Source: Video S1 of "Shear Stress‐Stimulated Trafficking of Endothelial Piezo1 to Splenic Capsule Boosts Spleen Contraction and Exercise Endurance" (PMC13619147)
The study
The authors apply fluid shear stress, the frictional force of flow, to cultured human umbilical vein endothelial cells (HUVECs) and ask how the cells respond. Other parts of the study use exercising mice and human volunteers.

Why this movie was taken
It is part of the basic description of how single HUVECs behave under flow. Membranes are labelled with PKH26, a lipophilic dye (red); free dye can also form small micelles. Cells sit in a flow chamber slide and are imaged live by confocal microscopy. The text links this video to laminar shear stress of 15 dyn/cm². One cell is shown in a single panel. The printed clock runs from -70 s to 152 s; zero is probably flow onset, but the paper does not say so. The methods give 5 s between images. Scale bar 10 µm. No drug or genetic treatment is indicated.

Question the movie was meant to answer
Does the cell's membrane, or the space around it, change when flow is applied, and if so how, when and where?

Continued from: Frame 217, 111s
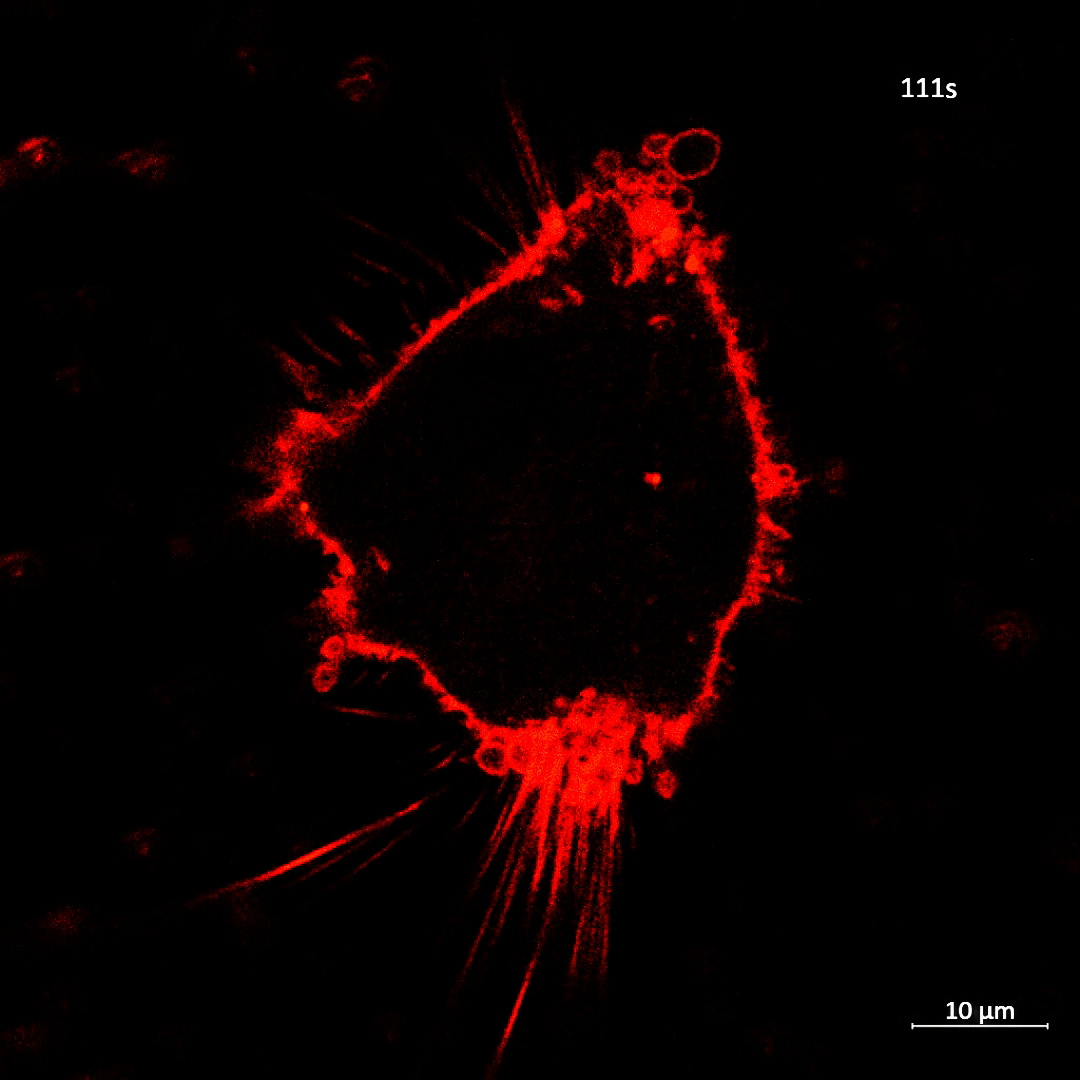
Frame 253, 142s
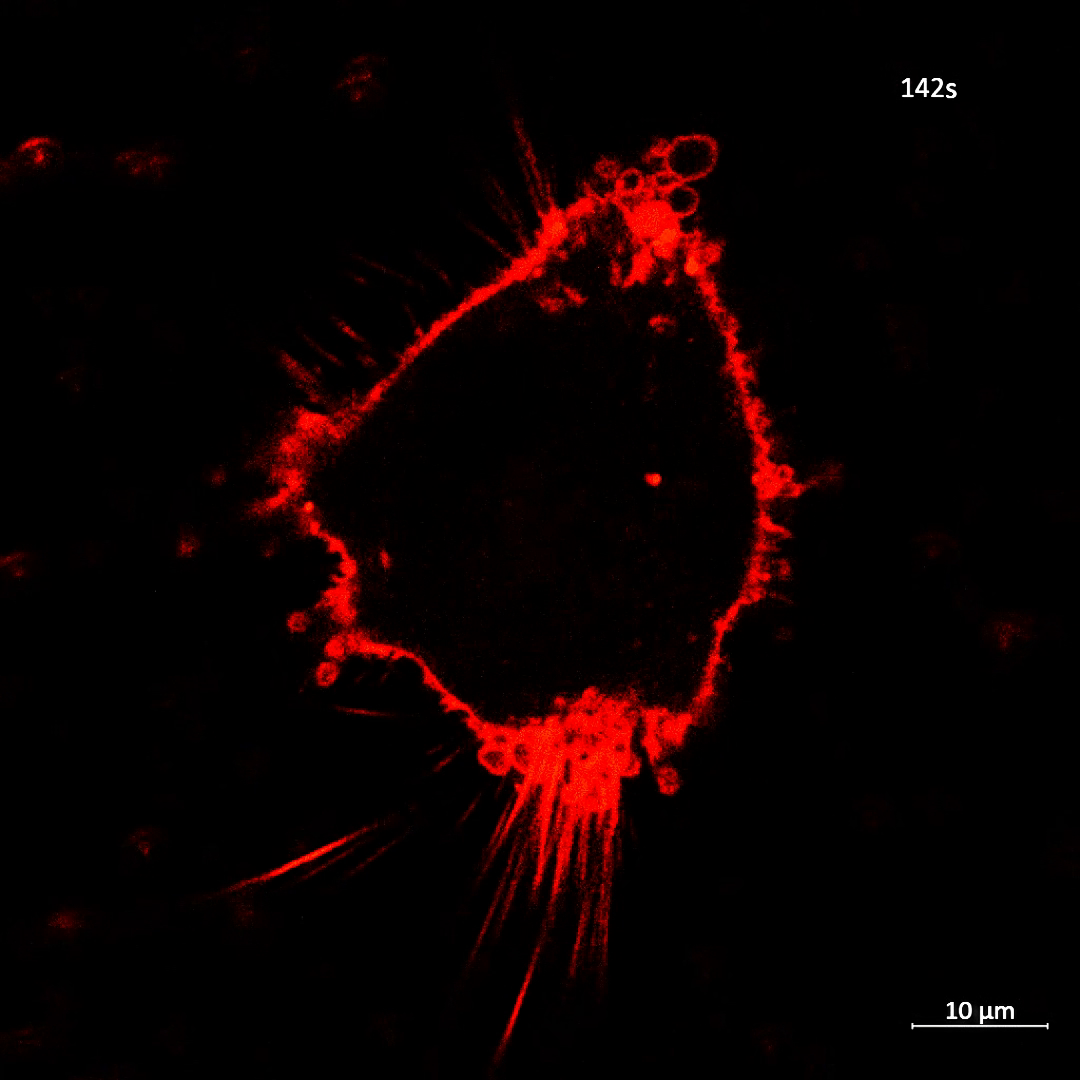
The cell's bleb-like response becomes mixed, with some spheres settling in and others receding. At the membrane-rich end, one ring about 1 µm wide sharpens and its neighbour widens to about 2 µm. The first ring there collapses to a solid remnant under 1 µm, the ring at the fibre base narrows from about 2.2 to 1.8 µm, and the lower corner ring also shrinks. Even the largest loses about a tenth of its inner width. Blebs in other cells typically retract over 1-2 min as a contractile cortex re-forms (PMC4632591), so retraction is plausible here, although spheres shifting out of the optical section would also narrow.

The space outside the side-fibre flank changes too. A body of about 1.3 µm appears near the corner rings at 117-122 s, 2-3 µm from the membrane; the fainter one farther out sharpens, and two more become visible by 127-132 s. A fainter one lies beyond the opposite flank. All hold position for the rest of the interval despite presumed flow, so they are probably tethered outside the section, on unseen fibres or stuck to the substrate.

Other bodies show in single images: two beside the fibre base at 132 s and one beyond the opposite flank at 117 s and again at 132 s. Fluid a micrometre above the surface should move over 1,000 µm/s at 15 dyn/cm² and smear a free particle during the scan, so these compact bodies were probably slowed or briefly caught. None is seen leaving this cell.

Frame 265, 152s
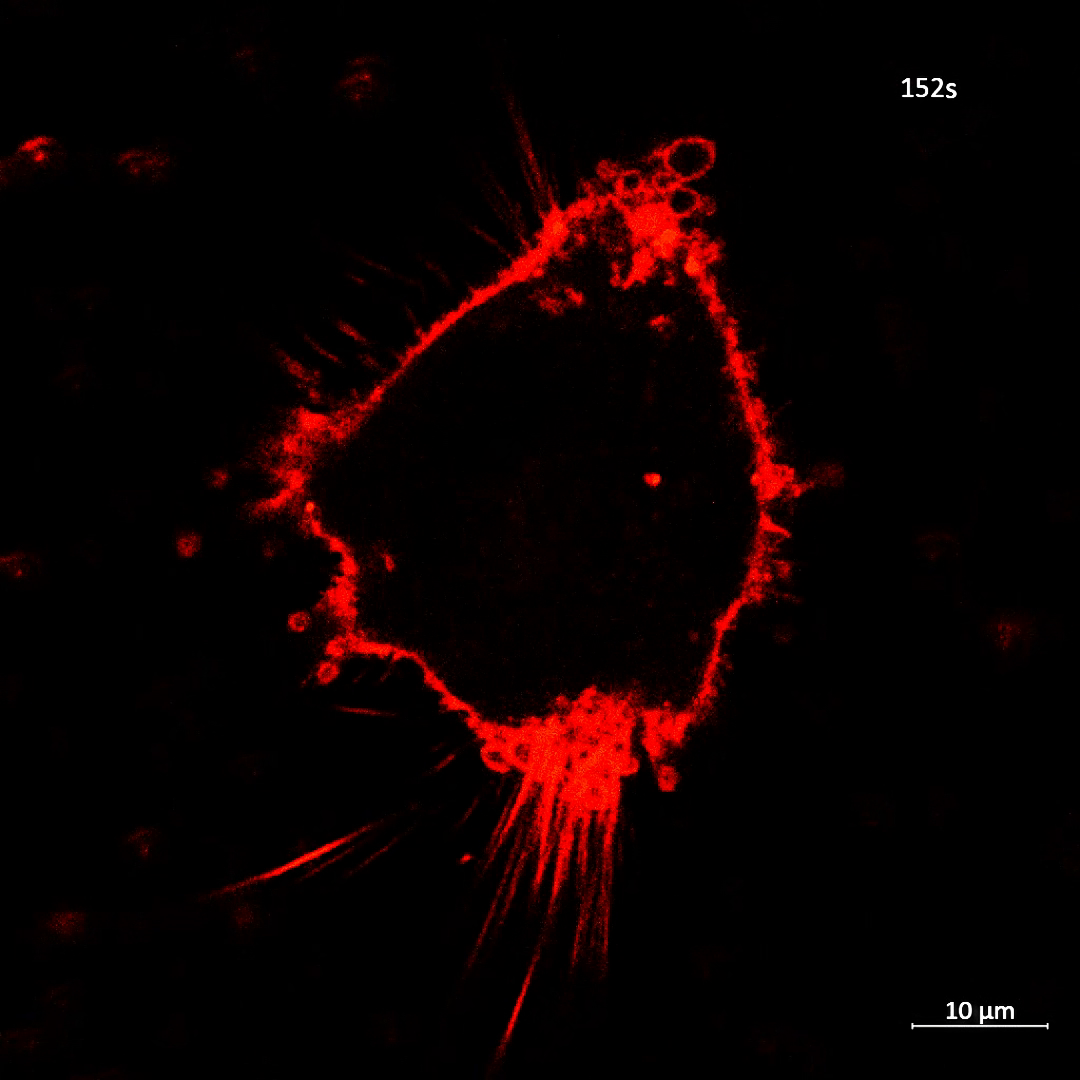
The cell ends the recording with its membrane spheres partly receding rather than at a plateau. Over these 10 s the largest ring narrows from about 3.8 to 3.4 µm, the ring at the fibre base from about 1.8 to 1.2 µm and the lower corner ring also shrinks, while several smaller rings in the end cluster hold. Unequal changes in neighbouring spheres fit individual retraction or draining better than one shared focus shift, though a sphere moving through the plane would also narrow. The long fibres persist and the flank hardly moves further, so adhesion survives.

The bodies outside the side-fibre flank remain where they were, and the farthest, about 1.4 µm across, grows brighter. They are the most lasting change in the surrounding space, but no connection to the cell and no moment of release is visible, so they may be shed membrane, swellings on unseen fibres or settled material.

A compact particle appears beside the fibre base at 147 s, and a similar one lies about 2.7 µm farther along the fibres at 152 s. If they are the same body, it moves only about 0.5 µm/s, far below the flow expected near the surface, so it is probably tethered or creeping along a fibre; two different particles remain possible. Its origin is unseen.

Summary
This endothelial cell slowly pulls in one flank from the first image while membrane is stored, probably as folds, at its two ends. From -70 to -9 s it produces no clear spheres, but a corner protrusion turns into curved threads. A knob forms there at zero and is a hollow ring by 10 s. Further spheres appear at two sites at 35 s; beside the membrane-rich end, one widens from about 2.2 to 3.6 µm between 71 and 76 s and reaches 4 µm. Smaller spheres cluster at both ends by 111 s. Then the response turns mixed: the first end ring collapses, the fibre-base and corner rings shrink, and the largest falls to about 3.4 µm by 152 s. This pattern fits blebbing, in which pressure pushes membrane off the actin cortex; at the corner, swelling of thin retraction fibres fits equally well.

The long fibres stay anchored. Fixed background spots brighten mainly up to about 90-110 s, so slow focal drift probably contributes to some changes.

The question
Partly. The PKH26-labelled membrane changes: hollow spheres are absent at -9 s, present at two sites by 51 s and abundant at both ends by 111 s, with some shrinking by 152 s. The first appears between -4 and 0 s; most follow at about 35-110 s, chiefly at the membrane-rich ends. The space around the cell changes late: from about 100-132 s, four bodies of roughly 1-1.4 µm become visible outside the side-fibre flank and stay in place, and other compact bodies show briefly near the long fibres and beyond the opposite flank. None is seen leaving the cell, so vesicle release is not shown. Flow as the cause remains unproven, because zero is only presumed to be flow onset, one cell lacks a no-flow control, and focal drift or imaging light could contribute.

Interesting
Neighbouring spheres behave oppositely. The first end ring begins shrinking as the adjacent one inflates, then nearly vanishes while the larger persists. If they share a lumen, the smaller could drain into the larger; alternatively its cortex re-forms, as in blebs that retract over 1-2 min in other cells (PMC4632591), or it leaves the section. Confidence is high for the change in the section, low for cause. Photobleaching one sphere, an actin reporter and z-stacks would separate these.

The inward creep of one flank starts before zero. It covers about 2-3 µm by 152 s, against about half a micrometre or less along most of the opposite flank, and the section shrinks by about 5% before zero and 14% overall, with no speeding up at zero. Local contraction or weakening adhesion would explain the side fibres left outside. Confidence is high for the displacement and for its starting before zero, moderate for contraction, since drift is present. Myosin inhibition with three-dimensional imaging would test it.

The stationary bodies outside that flank sharpen late, after most brightening of the fixed background spots. They could be swellings on fibres outside the plane, comparable to the bulges that raised membrane tension makes on retraction fibres (PMC11900186), or vesicles that settled. Confidence is low. Z-stacks and a tetraspanin marker, with a no-flow control, would distinguish them.

